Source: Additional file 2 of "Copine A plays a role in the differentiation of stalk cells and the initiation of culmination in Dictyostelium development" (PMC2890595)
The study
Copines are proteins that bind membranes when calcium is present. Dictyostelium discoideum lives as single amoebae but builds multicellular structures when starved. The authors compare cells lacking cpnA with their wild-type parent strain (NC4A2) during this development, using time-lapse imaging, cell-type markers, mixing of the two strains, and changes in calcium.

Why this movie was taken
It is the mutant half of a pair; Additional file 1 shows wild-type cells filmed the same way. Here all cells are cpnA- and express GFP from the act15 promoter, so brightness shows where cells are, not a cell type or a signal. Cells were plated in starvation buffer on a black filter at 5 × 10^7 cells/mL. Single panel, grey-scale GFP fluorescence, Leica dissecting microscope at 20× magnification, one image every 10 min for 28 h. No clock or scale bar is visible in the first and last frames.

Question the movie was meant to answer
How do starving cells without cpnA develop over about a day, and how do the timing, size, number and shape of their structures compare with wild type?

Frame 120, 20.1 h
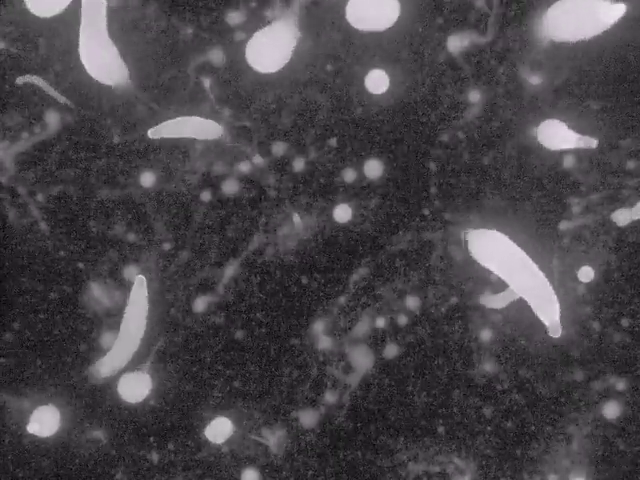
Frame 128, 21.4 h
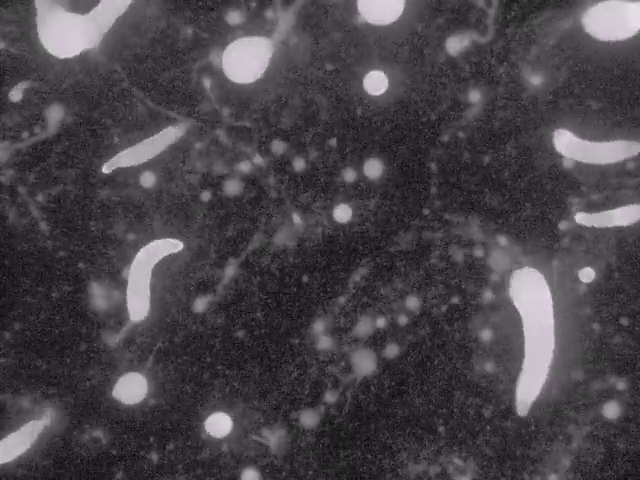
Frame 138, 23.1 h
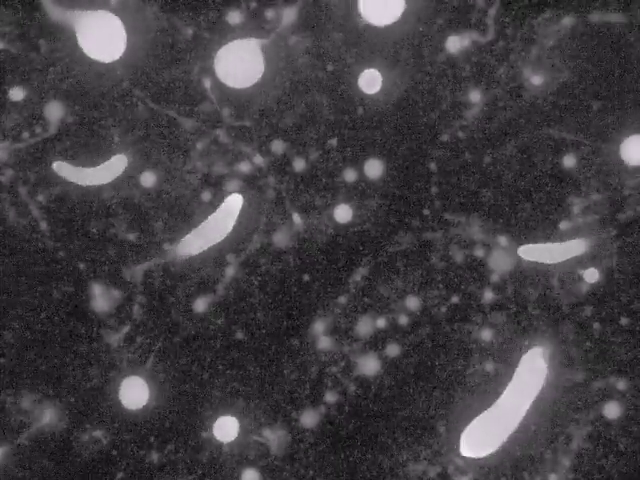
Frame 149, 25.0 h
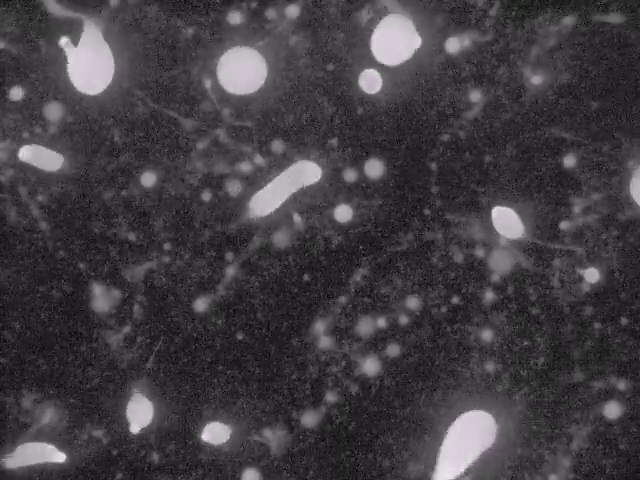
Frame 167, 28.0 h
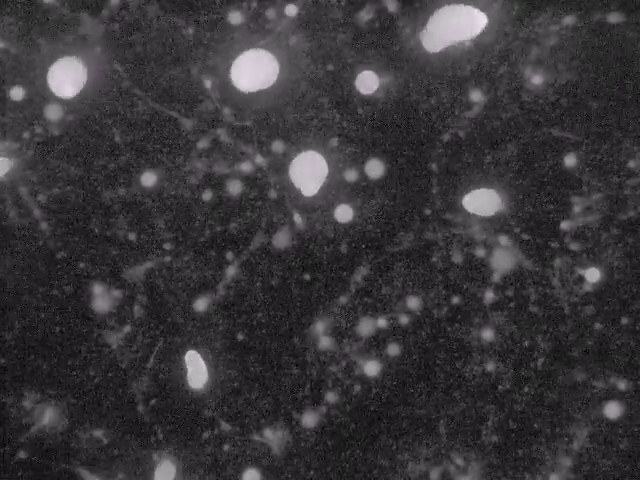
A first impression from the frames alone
Several separated balls put out tips within about an hour after long stillness. Seen: between about 24.6 and 25.5 h, four well-separated rounded structures of very different size show a notch, nipple, point or finger. Several had been compact for hours. First tips, by contrast, were spread over about 7 h. Inference: a shared cue such as ammonia loss, drying, light, or a common differentiation clock could release arrested tips together. Chance clustering is possible, and the middle slug does the opposite by rounding at this time.

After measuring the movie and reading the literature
Stalled slime-mould balls grow new tips again
In one film of slime moulds lacking the copine A gene, four slugs that could be followed rounded up into balls and later grew a new tip, three of them becoming slug-shaped again; four tips in the field appeared within about half an hour, which could still be chance.

Dictyostelium cells lacking copine A build large slugs that cannot finish fruiting. The first reader noticed that late in the movie four resting bodies put out tips almost together, and suggested a shared cue. That cue cannot be tested here: there is one mutant field, no side view and no record of ammonia, humidity or ambient light.

The tips are real. The lower-left ball bulges at frame 146, the teardrop is notched at 147, and the large top ball and lower-middle ball show a nipple or point by 149, about half an hour near 24.5-25.0 h. Debris does not move and brightness has no step. Stillness for hours holds for two of the four, at about 6 and 5.5 h; the top ball was cut by the edge and the teardrop formed from touching bodies.

Four bodies could be followed from slug to ball to new tip, and three elongated again before the film ended. The lower-middle and middle bodies keep a similar estimated volume as they round up, so they truly became balls and were not slugs seen end-on. The lower-left is less clear, its estimate falling from about 20,000 to 14,000 cubic pixels, and the teardrop's halves by frame 165.

Synchrony is unsettled. For it, four of five large compact bodies tipped within four frames. Against it, the fifth waited until 159, small balls never tipped, other tips came at 114, 117 and 164, one ball rested only about an hour, and slugs rounded up in the same hour. Random onsets give such a cluster in 4 per cent of trials for the strict list of 8, 9 per cent for 10 and 20 per cent for 12, with the window chosen after looking. Ammonia vapour releases tips in another mutant, so a cue is possible.

I favour independent cycling: slug, ball, new tip, slug. That the ball is a failed fruiting attempt is inference from thin strands and the paper's text. The paper says some slugs form a stalk-like structure and move away; its Figure 2 shows balls without comment. Re-tipping and rest times are what is left as new. Wild type showed no such cycle by eye, though the automatic test there was unreliable.

To settle it, score onsets blind in several mutant fields against shuffled times, and apply ammonia or light pulses.

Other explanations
Shared cue (volatile such as ammonia, humidity, light), about 0.22. For: 4 of 5 large compact bodies in half an hour, whatever their size; ammonia vapour gives tips in adgf- mounds within 3.5 h (PMC12711200), though there a gain of ammonia acts, not the loss the first reader proposed. Against: 1 of 5 waited until 159, smaller balls never tipped, slugs rounded in the same hour, no image-wide step, a water-filled outer dish limited drying, and GFP exposure recurred every 10 min throughout. Cause untested.
Common differentiation clock, about 0.1. For: same starvation time. Against: other tips at 114, 117, 159, 164 and unequal rests.
Local pair effect, about 0.04: the two bottom balls are about 80 px apart, the two upper about 300 px; not excluded.
Upright tips that merely tilted, about 0.03 for the small balls: against it, volumes and blank faces. Less well excluded for the two upper bodies; the V body's volume drop to 37k may mean it stood up or lost cells.
Stage, focus, splice or display artefact, under 0.01.

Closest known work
Nearest: PMC2890595 (source, opened). Same movie; same idea of a failed culmination followed by moving off. Left as new: rounding into balls, rests of about 1 to 6 h, and re-tipping.
PMC12711200 (opened, passages): tipless adgf- mounds make tips within 3.5 h of ammonia, also across a divided dish. Differs: imposed treatment, first tips, another gene.
PMC3783435 (opened, passages): dhkD- mounds move, then stop and try to form fingers. Differs: mound stage, mostly no tips.
PMC1431509 (opened, passages): calcineurin B knock-down gives extra tips on rising spore heads, rescued by 10% wild type. Differs: fruiting bodies form, no return to a slug seen in the passages.
PMC10539598 (opened, passages): nothing matching. PMC2726288 and PMC3085826: abstracts only. Seven searches of openly licensed papers found no report of cpnA- re-tipping; older slugger-mutant papers were not reachable.

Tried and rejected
Tilt of upright fingers: rejected for lower-middle, weakly for lower-left, open for the two upper bodies. Stage movement, brightness step, splice: rejected. Automatic ball-exit detector as sole evidence: finds 3 of 4, misses the V body, and adds flicker and wobble hits. Same detector on wild type: changes with threshold, not used as a control. Strong synchrony: not accepted, since P runs from 0.02 to 0.20 with the event list. Corrected on re-check: the corner-ball tip at 117 is a first tip and the upper-right tip at 110 follows a fusion, so neither counts as re-tipping; the per-body test in a check did include the corner ball.

